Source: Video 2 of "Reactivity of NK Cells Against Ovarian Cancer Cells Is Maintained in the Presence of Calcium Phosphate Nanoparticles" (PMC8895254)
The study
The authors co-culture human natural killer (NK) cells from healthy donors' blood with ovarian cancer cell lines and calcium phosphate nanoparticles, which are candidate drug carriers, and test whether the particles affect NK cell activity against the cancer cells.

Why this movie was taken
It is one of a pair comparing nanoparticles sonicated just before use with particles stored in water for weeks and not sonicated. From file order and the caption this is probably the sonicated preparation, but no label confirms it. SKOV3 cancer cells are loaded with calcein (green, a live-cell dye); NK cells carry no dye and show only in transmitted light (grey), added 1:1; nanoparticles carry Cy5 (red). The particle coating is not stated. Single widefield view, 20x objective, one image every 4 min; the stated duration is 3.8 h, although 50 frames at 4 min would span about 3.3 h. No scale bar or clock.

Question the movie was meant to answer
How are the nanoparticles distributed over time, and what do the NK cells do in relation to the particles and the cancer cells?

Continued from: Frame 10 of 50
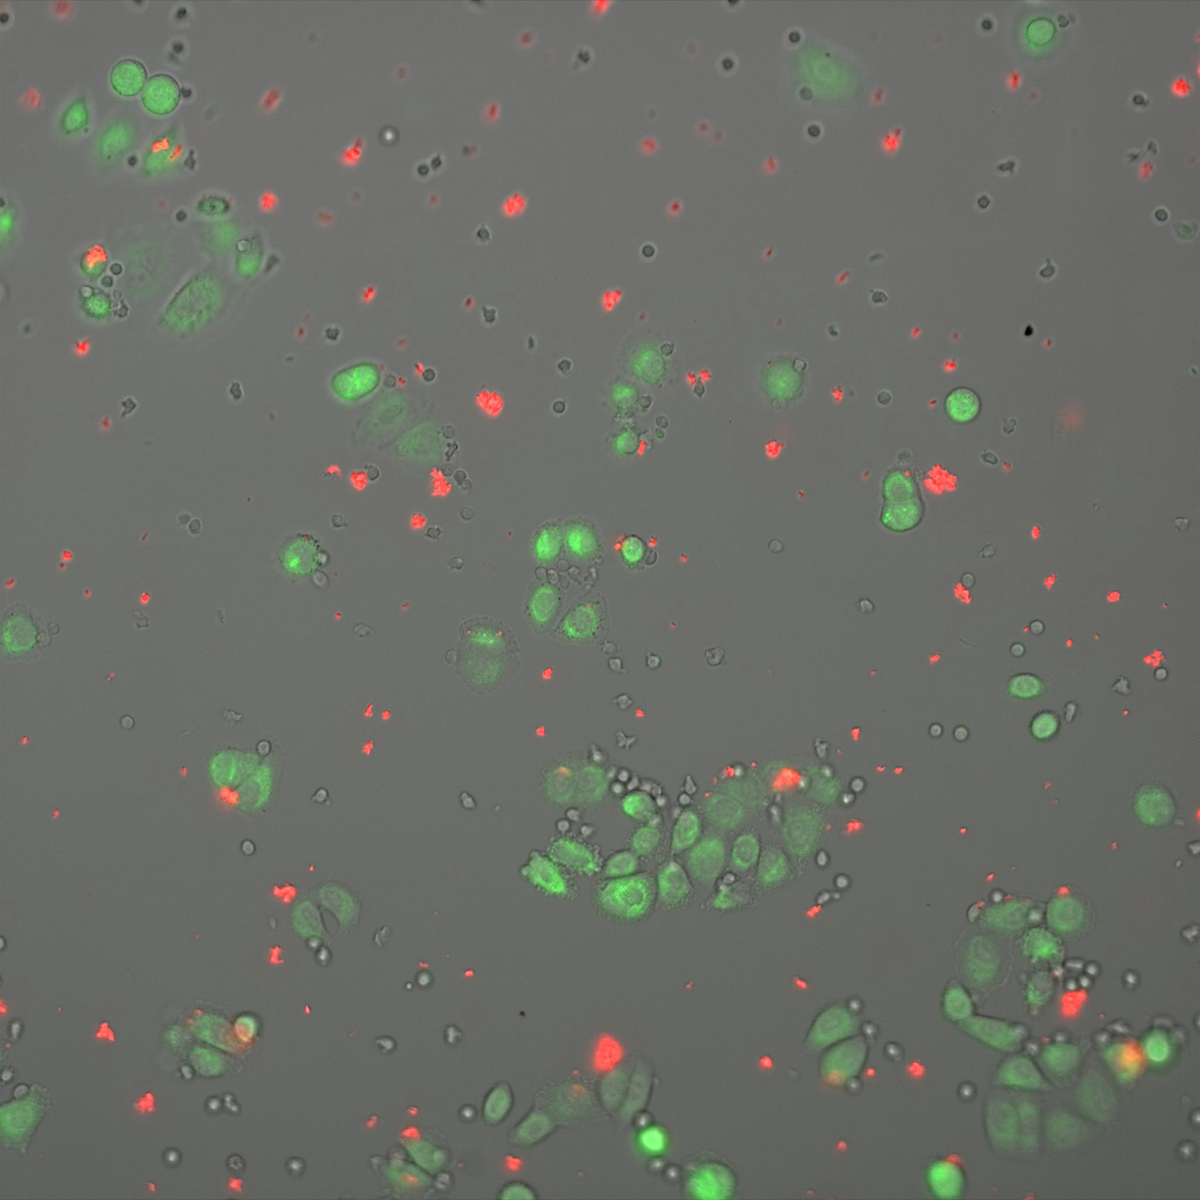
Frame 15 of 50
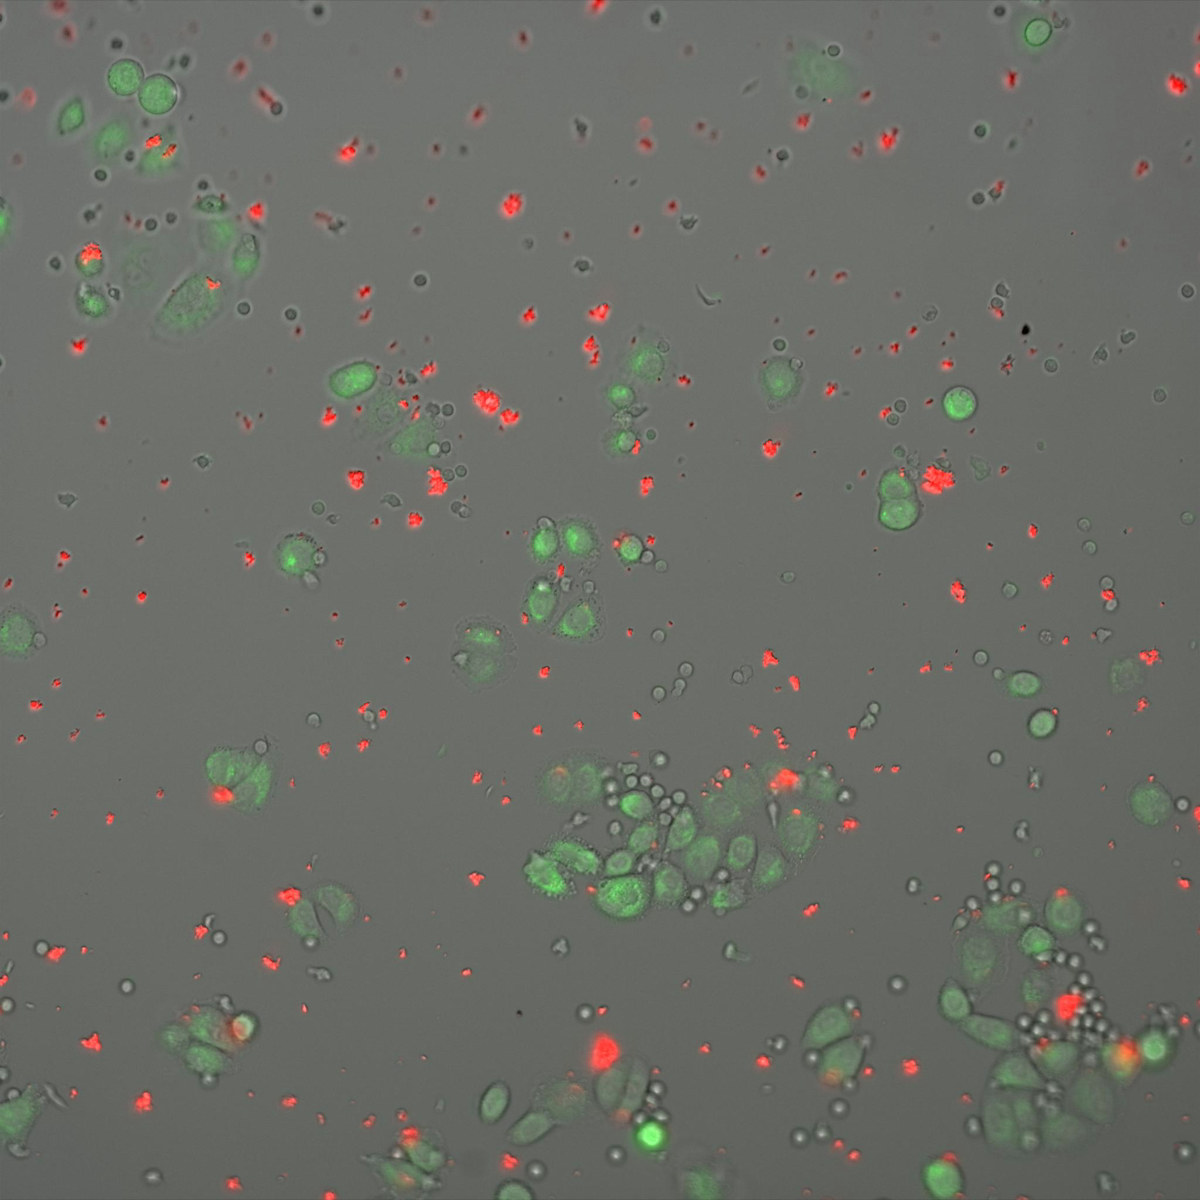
NK cells are concentrating on the right-hand SKOV3 island. The small group at the dead cell and large agglomerate has grown to roughly twenty, mostly rounded cells, over about 20 min. Adhesion, exposed material from the dying cell or chemokine release could all sustain this, and drift may supply some cells. The particle-rich site clearly does not repel them, but the dead cell is an equally good reason to gather. A few NK cells also collect beneath the central island, beside the granular cell.

At the lower border, a rounded, bright SKOV3 cell dies in a readable sequence: a small elongated, NK-like cell lies on its upper rim, one step later its margin blebs, and in the next step it loses about half its calcein and turns grainy. This fits a lytic attack, although delivery is not visible. In the upper-middle trio, the middle cell, flat and faint from the start, loses about two-fifths of its remaining dye in the last step and becomes grainy, so it too probably ruptured; NK cells and agglomerates both lie nearby. Milder dimming elsewhere may be bleaching.

Cy5 agglomerates have become more than three times as numerous as at the start. Some newcomers slide before stopping with no cell attached, so passive drift moves them. One settles in the gap between the four cancer cells and stays, yet NK cells remain there and all four keep calcein.

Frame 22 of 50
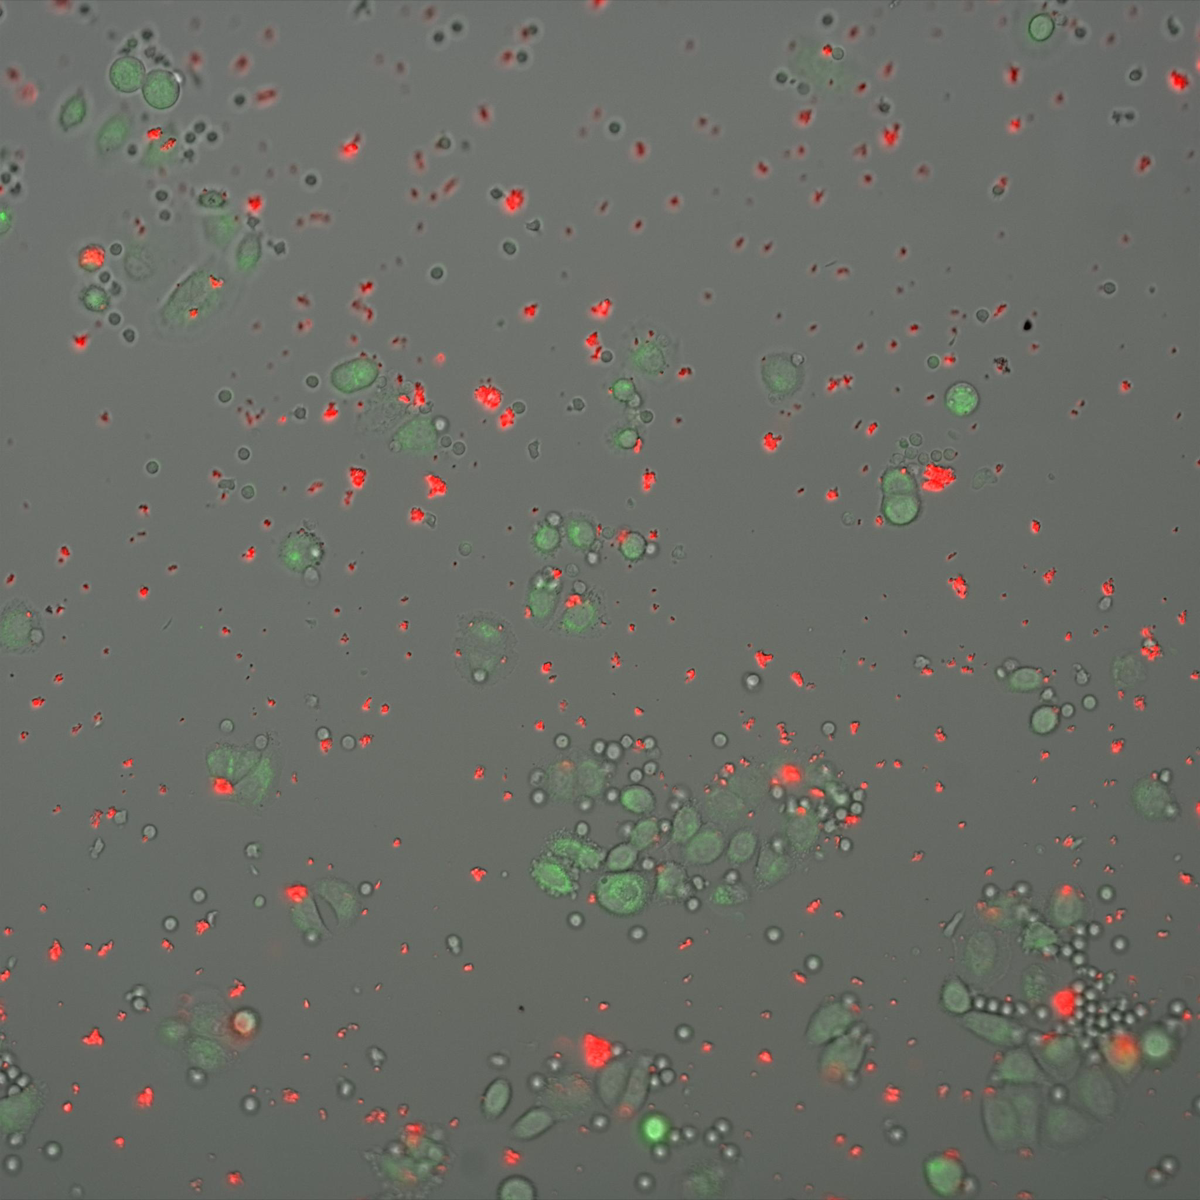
NK cells are building stable clusters on selected parts of the SKOV3 islands rather than spreading evenly. At the dead-cell site in the right-hand island, the group grows further and packs tightly beside the large agglomerate. A second cluster forms quickly at the right end of the central island; about a dozen NK cells mingle there with agglomerates and dim cancer cells. Meanwhile, some cells leave the central island's upper pocket and collect just outside it, so adhesion there is reversible.

NK cells also gather between the right-hand cell pair and its agglomerate, but most agglomerates in open space attract no lasting group. Cancer cells, perhaps injured ones, therefore seem the likelier anchor. One exception begins here: right of the central island, an elongated, NK-like cell attaches to an agglomerate that landed a few minutes earlier, and stays on it.

The spiky cell just above the dead one has an NK-sized cell pressed to its lower edge throughout, yet fades no faster than its neighbours, so stable contact does not guarantee quick lysis. The granular cell at the central island's lower edge is now ringed by a faint round membrane ghost, which strengthens the case that it ruptured. The middle cell of the upper-middle trio goes on draining to almost nothing after its sudden drop. Dimming elsewhere is too gradual and widespread to separate leakage from bleaching.

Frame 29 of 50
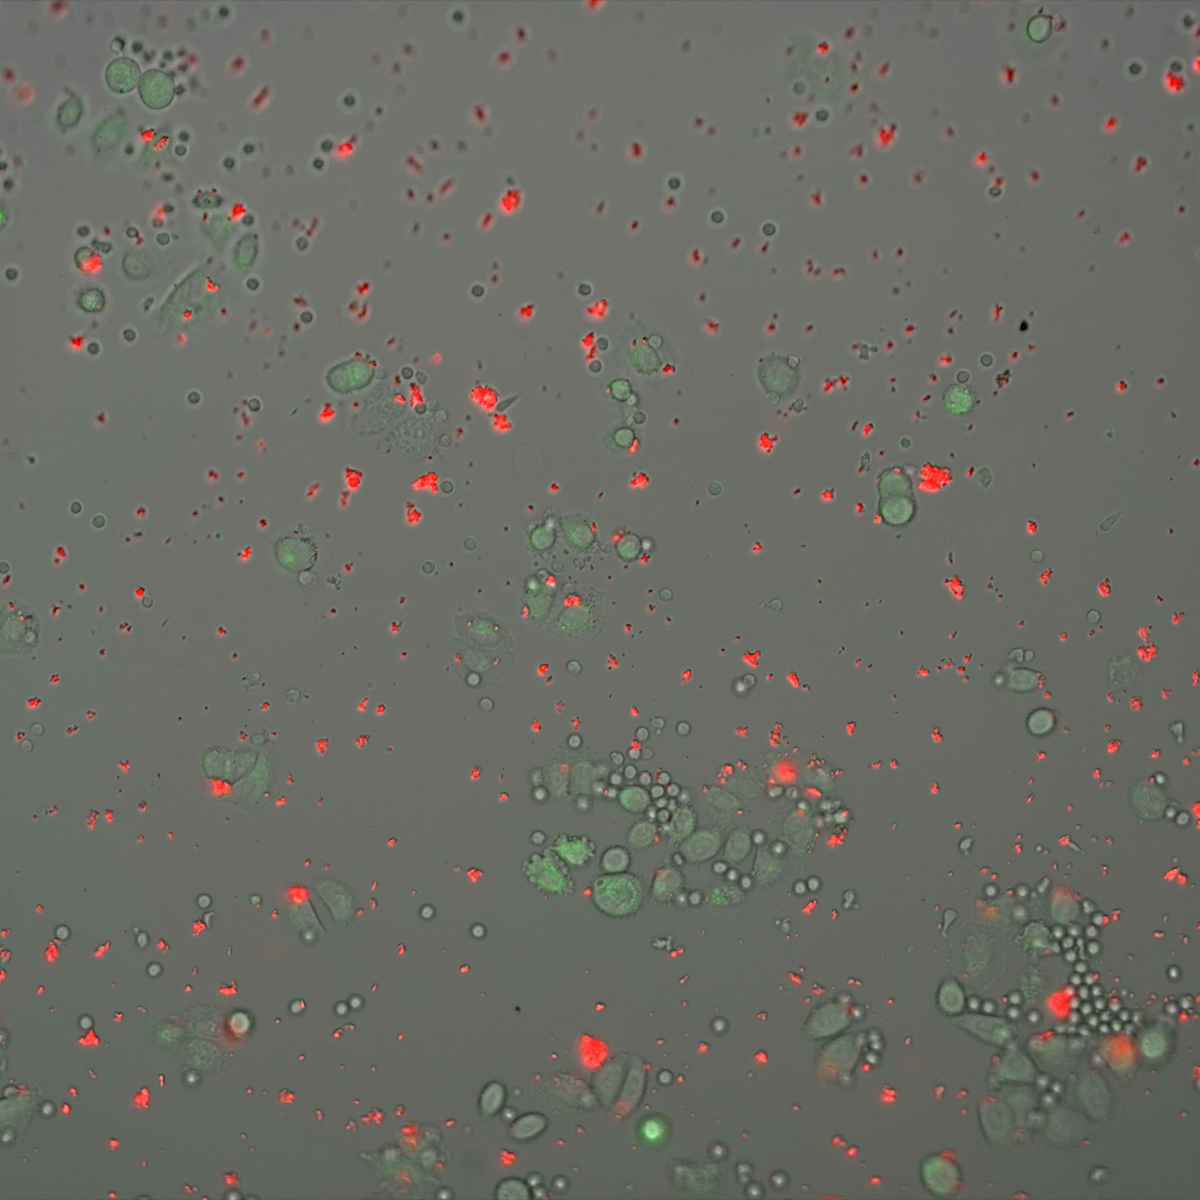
NK cells are moving between SKOV3 sites as well as accumulating. They refill the central island's upper pocket, forming a tight, mostly rounded group along its inner edge in the second half of the interval, while the group at the island's right end thins. The latter was therefore less stable than it looked. NK cells also leave the gap between the right-hand cell pair and its agglomerate; both cancer cells keep calcein, so this contact ended without visible lysis. Others collect beside the lower-right pair, and the cluster at the dead cell persists.

In the upper-middle trio, the lower cell loses about two-fifths of its calcein in the first 4-min step, turns grainy, then drains almost completely over about 20 min and leaves a flat remnant, consistent with rupture followed by slow emptying. NK cells gather there beforehand, but agglomerates are also present, so the cause is unresolved. The two cells at the central island's lower-left edge, already ringed by blebs, retain dye; in the last step the upper one contracts sharply and brightens as its contents concentrate, suggesting injury with the membrane still intact.

Most Cy5 agglomerates stay put as NK cells come and go, further evidence against routine pickup of the large ones. The elongated cell docked right of the central island stays attached throughout, pivoting about its agglomerate without carrying it away.

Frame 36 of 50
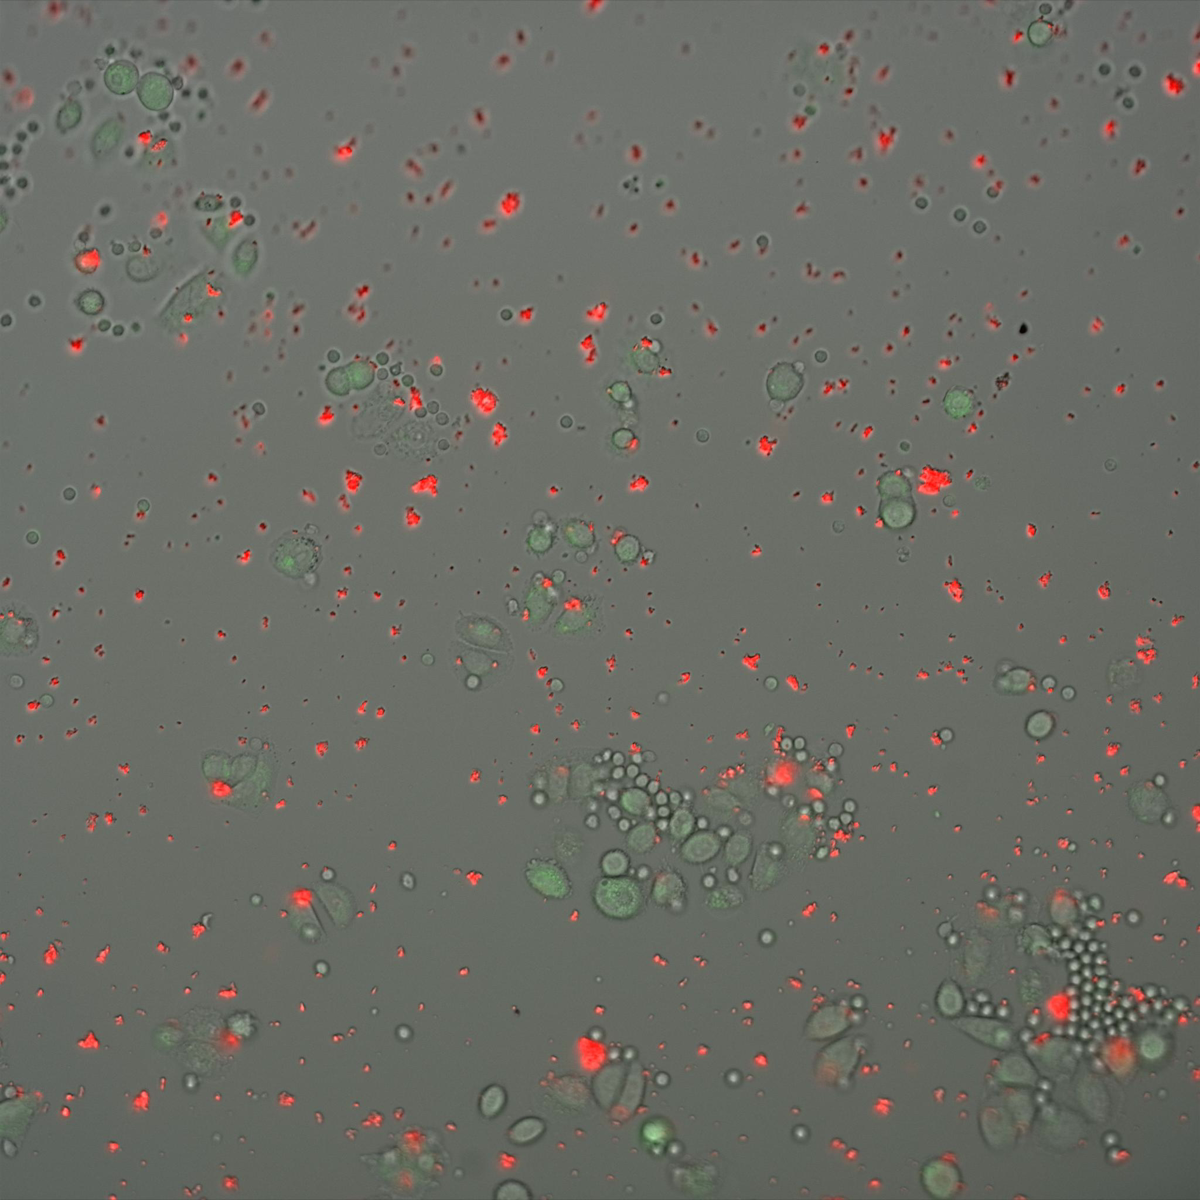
Killing continues patchily. Of the two blebbing SKOV3 cells at the central island's lower-left edge, the contracted upper one stays bright for one more step, then loses about three-quarters of its calcein at once and leaves a faint grainy body with ballooned membrane, consistent with rupture. A small round cell lies at its upper margin just beforehand, so an NK attack is possible but not shown. Its neighbour keeps its dye and loses most of its blebs, so blebbing was not necessarily fatal. The bright cell near the lower edge only fades steadily, although small cells now press on its deforming lower side; a rounded cell in the lower-left cluster becomes granular and looks injured.

NK cells add to existing gatherings: the dead-cell cluster packs more densely and the central island's upper pocket stays crowded. Cells also regroup at that island's right end. Several surround the upper-middle trio's remnants and its bright survivor. That survivor has long shown a boundary between two halves and now rounds into two lobes, so it is probably two adjoining cells, perhaps recent daughters.

Most agglomerates remain in place. The elongated cell docked on one rounds up but stays attached. At the lower right, another agglomerate appears already joined to a small round cell; the pair shifts together by about two to three NK-cell diameters in one step, then stops, still joined. Agglomerates without cells have slid in the same direction, so drift explains this as well as carriage does.

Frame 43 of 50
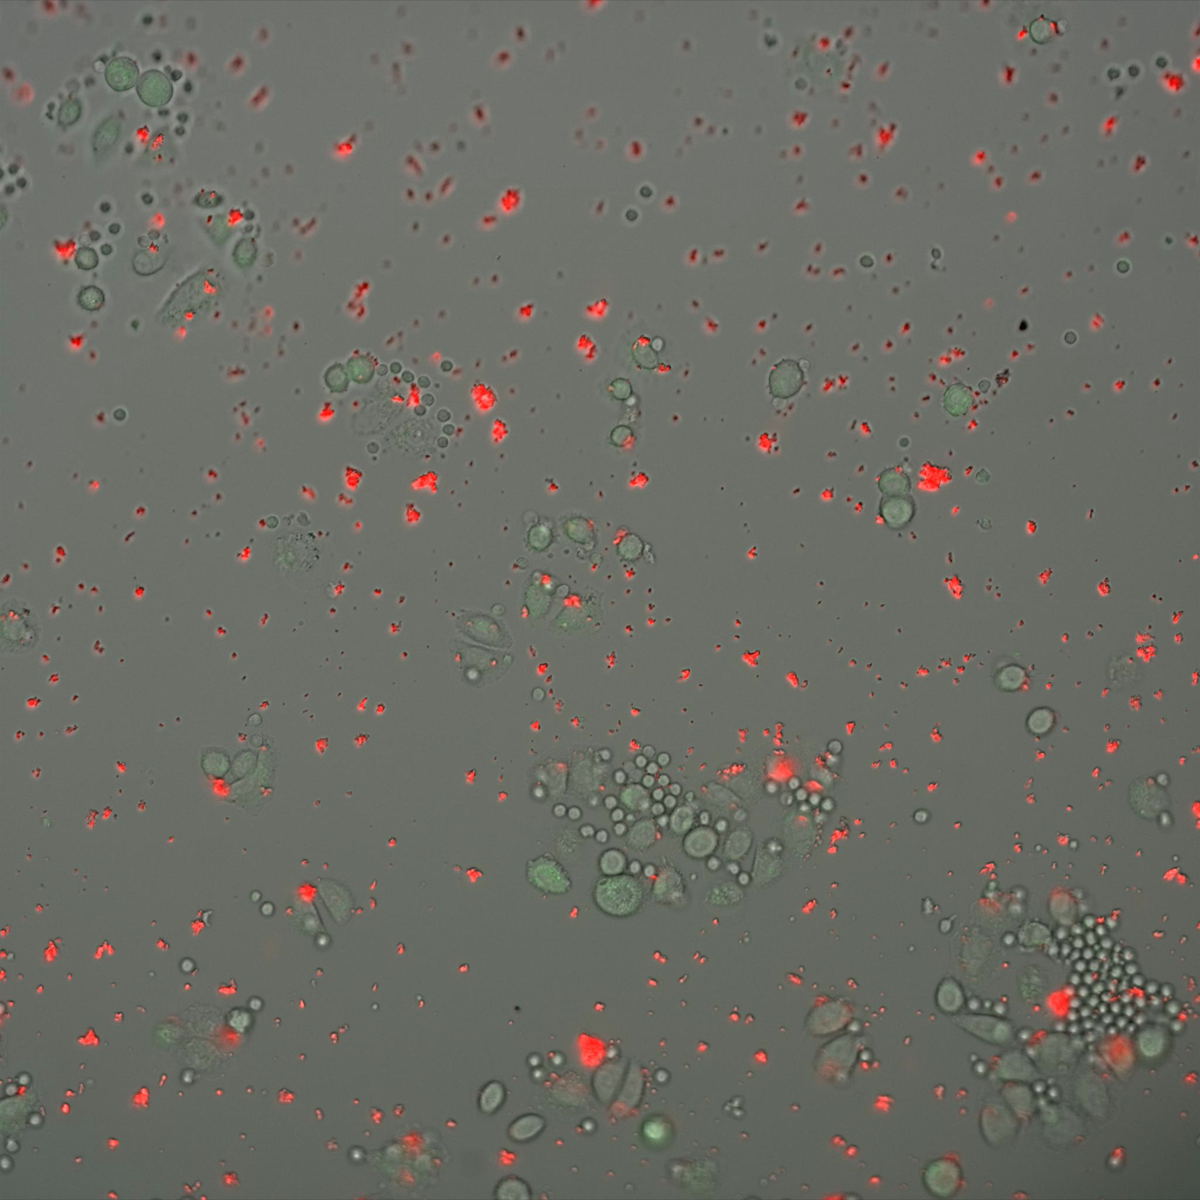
An NK-associated killing occurs at the isolated SKOV3 cell between the upper-middle trio and the left-hand cluster. Small cells have touched it for an hour or more while it is rounded and granular; within the first 4-min step it loses over a third of its remaining calcein and flattens, then falls to about a third over the next few steps as a spread, grainy remnant. The sudden onset fits membrane rupture, probably by perforin and granzymes, although delivery itself is not visible, and fading has left little dye from which to judge. Only small Cy5 spots lie on its margin, so killing did not require a large agglomerate there. NK-sized cells remain along the remnant's upper edge.

In the trio, the two rounded survivors keep their dye and shape while NK cells line the neighbouring remnants, so nearby NK cells do not ensure rapid lysis. The dead-cell cluster stays dense, and cells at the central island's right end gather into a tighter group.

In the upper-left group, a large agglomerate overlapping a rounded SKOV3 cell shifts off it within one step, exposing a cell that still holds calcein. That overlap was therefore probably loose surface contact, not uptake. Below the isolated cell, an NK-sized cell docks on an agglomerate that had not moved for over half an hour, turns and nudges it by a fraction of a cell width, and stays. The two earlier cell–agglomerate pairs also remain joined, so some NK cells can hold particles without carrying them far.

